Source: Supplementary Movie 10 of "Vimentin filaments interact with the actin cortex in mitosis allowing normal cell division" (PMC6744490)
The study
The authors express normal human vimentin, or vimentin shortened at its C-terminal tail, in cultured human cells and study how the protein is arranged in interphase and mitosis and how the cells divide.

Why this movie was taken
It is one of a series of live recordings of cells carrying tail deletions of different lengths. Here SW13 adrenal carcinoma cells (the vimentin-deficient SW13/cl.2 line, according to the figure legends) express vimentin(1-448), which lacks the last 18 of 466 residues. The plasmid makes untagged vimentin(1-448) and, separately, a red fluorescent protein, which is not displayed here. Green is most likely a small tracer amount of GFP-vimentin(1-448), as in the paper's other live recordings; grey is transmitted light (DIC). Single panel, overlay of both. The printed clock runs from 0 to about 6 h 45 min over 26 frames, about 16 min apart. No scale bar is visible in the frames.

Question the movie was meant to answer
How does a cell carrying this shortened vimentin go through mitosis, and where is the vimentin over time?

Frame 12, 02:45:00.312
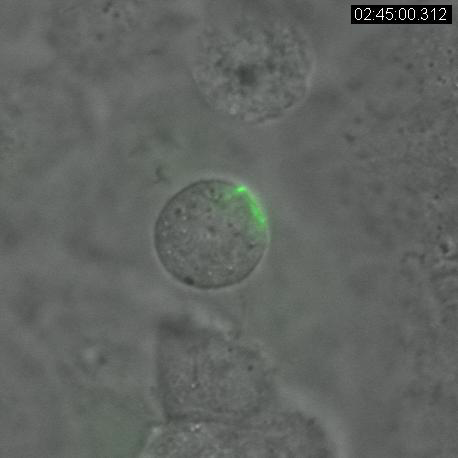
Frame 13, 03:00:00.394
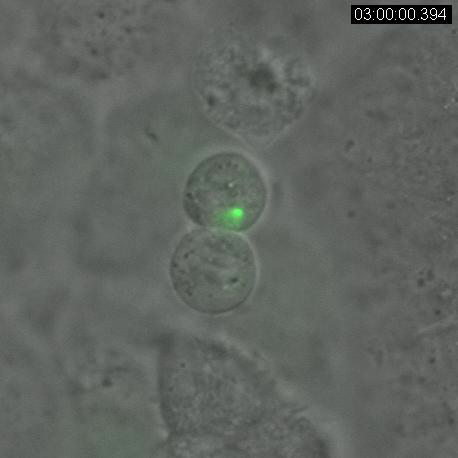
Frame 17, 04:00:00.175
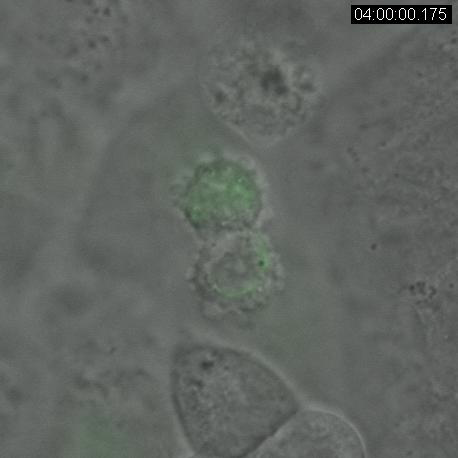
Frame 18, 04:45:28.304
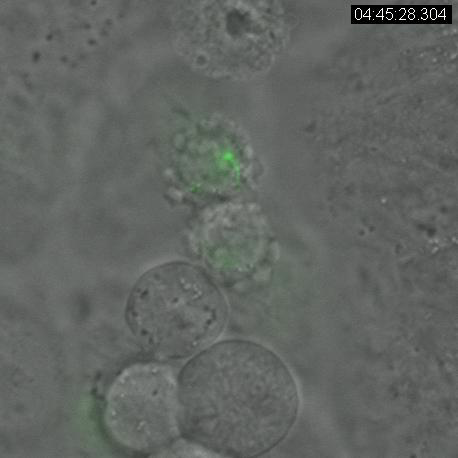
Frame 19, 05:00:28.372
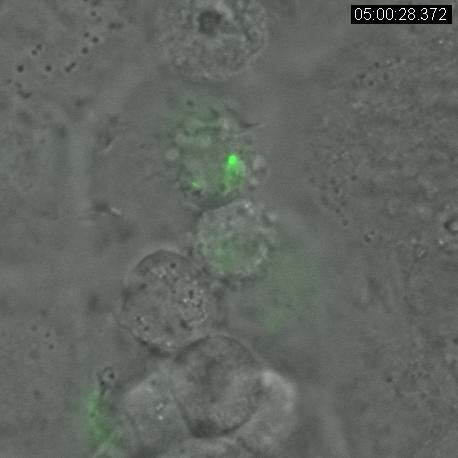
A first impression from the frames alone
Compact vimentin(1-448) vanishes into a cell-filling haze after furrowing, then a compact form returns. Seen: the dense bundle survives rounding and division and is still bright at 3:15. It is a weak patch by 3:30 and grainy haze by 3:45-4:00, and a spot with a thin strand is visible at 4:45. The notes estimate that the peak fell by about four fifths but the summed signal only by about a quarter, with the flat sheet equally blurred throughout. Known: vimentin disassembly is usually tied to mitotic entry and reassembly to exit. Inference: a real dispersal here would be at the wrong cell-cycle phase, and it coincides with the start of blebbing, so severing, stress kinases or calcium-activated proteases could be involved. The competing reading is that the bundle turned or sank out of the slice.

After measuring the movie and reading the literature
Vimentin bundle probably blurs out of focus, then returns
In one daughter of a dividing cell the bright vimentin bundle seems to melt into a haze for about an hour and then come back, but most of the light remains and bundles in two non-dividing cells blur and recover when the focus shifts, so it more likely left the focal plane than dissolved, although no depth images exist to prove it.

What was not tested comes first: no z-stack exists, so whether this bundle dissolved or left the focal plane is inferred, for one event in one daughter cell.

The cell entered mitosis with a thick bundle of vimentin(1-448), kept it while rounding, and passed it to the upper daughter. The observation is real in the displayed plane: the peak falls from 145 at 3:15 to 27 at 3:45-4:00, no bundle pixel remains, and a compact bundle of similar size is back at 5:00.

Leaving the focal plane is the better explanation. The time-lapses came from a Leica AF6000 LX, which I take to be widefield, where a displaced object becomes a haze that keeps much of its light. Summed light in frames 16-17 is about a fifth below frame 14, yet above frame 13, when the bundle was compact. The plane was raised at 2:30 and lowered after a 45-minute gap, and the bundle reappears after that gap. Two of two non-dividing bundles measured across a refocus behave alike: one in this movie (55, then 8-10, then 59-72) and one in Movie 11 (peak down 70%, sum down 30%, then recovered). Blurring the latter numerically predicts its known defocus with gain 0.78-1.21; the same operation on the daughter's returned bundle predicts the haze with gain 0.99-1.05.

Several results weaken this. Focus was nearly steady while the bundle was lost, so the daughter must have turned or settled, and DIC sharpness inside it did not settle that. The control bundle recovered more slowly than the daughter's and lost half its summed light. In Movie 11 the daughter's light fell by 66% as its spot blurred, and its return did not track refocus. A filled sphere fits the haze almost as well. In Movie 3 a bundle became haze and lost 59% of its light beside a steady neighbour. In Movie 9 a blebbing cell kept a compact spot in all 52 frames, so blebbing alone need not disperse such a spot, at least in that construct.

I give 77% to defocus, 12% to dispersal and 8% to a mixture. Severing, kinases and proteases are untested.

The paper says the bundles persist, sometimes at basal planes. Fig. 7h jumps from 3:00 to 6:00, and the supplement adds no live 1-448 data. The nearest opened work shows hypotonic dispersal and recovery of vimentin and one-sided inheritance of aggresomes. What remains new is only an unproven possibility.

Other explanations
A. True dispersal into soluble or particulate vimentin, then re-bundling: about 12%. For: loss under nearly steady global focus, coincident with the start of blebbing; uniform sphere fits frames 16-17 nearly as well; rapid reversible disassembly exists elsewhere. Against: return after a refocus and restart, same site and size, most light retained; 1 blebbing cell in Movie 9 keeps a compact spot through all frames (different construct).
B. Mixture of partial shedding and defocus: about 8%. For: grains and a thin arc in the lower daughter in frames 14-17; haze already 6.9 at frame 14 against 3.5 at frame 13. Against: haze back to 6.7 at frame 19 as the bundle sharpens.
C. Calpain or caspase cleavage, or severing: about 2%. No protease, calcium or kinase was imaged. Against: a bundle of nearly the original area returns within 1-1.5 h.
D. Bleaching, exposure or display: about 1%. Against: later peak 153 vs 145; steady background and mean brightness.

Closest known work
Nearest: PMC6744490 (source, passages read): same cell; reports bundle persistence, asymmetric partition and catastrophe, not a post-furrow haze. PMC1750924 (opened): aggresomes with vimentin cages pass through mitosis to one daughter; same one-sided inheritance, no dispersal in the passages read. PMC11257561 (opened): tagged vimentin disperses in about 3 min under hypotonic shock and reassembles in seconds to minutes; similar look, but an interphase network in COS-7 under an imposed shock. PMC10778383 (opened): blebbing favours edges lacking vimentin, also in mitosis; not about bundle dissolution. Not opened: PMC9664965 and PMC3861614 (abstracts). Left as new: only the untested possibility of a post-furrow dispersal, 1 event.

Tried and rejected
A fixed disk as the dispersal model made blurring look clearly better (R2 0.82 vs 0.68); with free radius, position and a sphere profile that advantage nearly vanished, so fit shape is not relied on. Local DIC sharpness as a test of axial motion was inconclusive. Texture of the 'grainy' haze was not analysed because of colour compression blocks (a check picture). Loss of summed light was rejected as evidence because frames 13 and 14, both compact, differ by 52%. Movie 3 as support for dispersal: peak 147 to 18, sum 134k to 55k while a neighbour's bundle stayed at 69-83 through frame 24. This counts against a pure focus-shift account there, but it is the tailless construct in a tall rounded cell in one plane, so ambiguous. An earlier claim that Movie 11's daughter conserved its light was narrowed: it holds only from frame 6 onward.

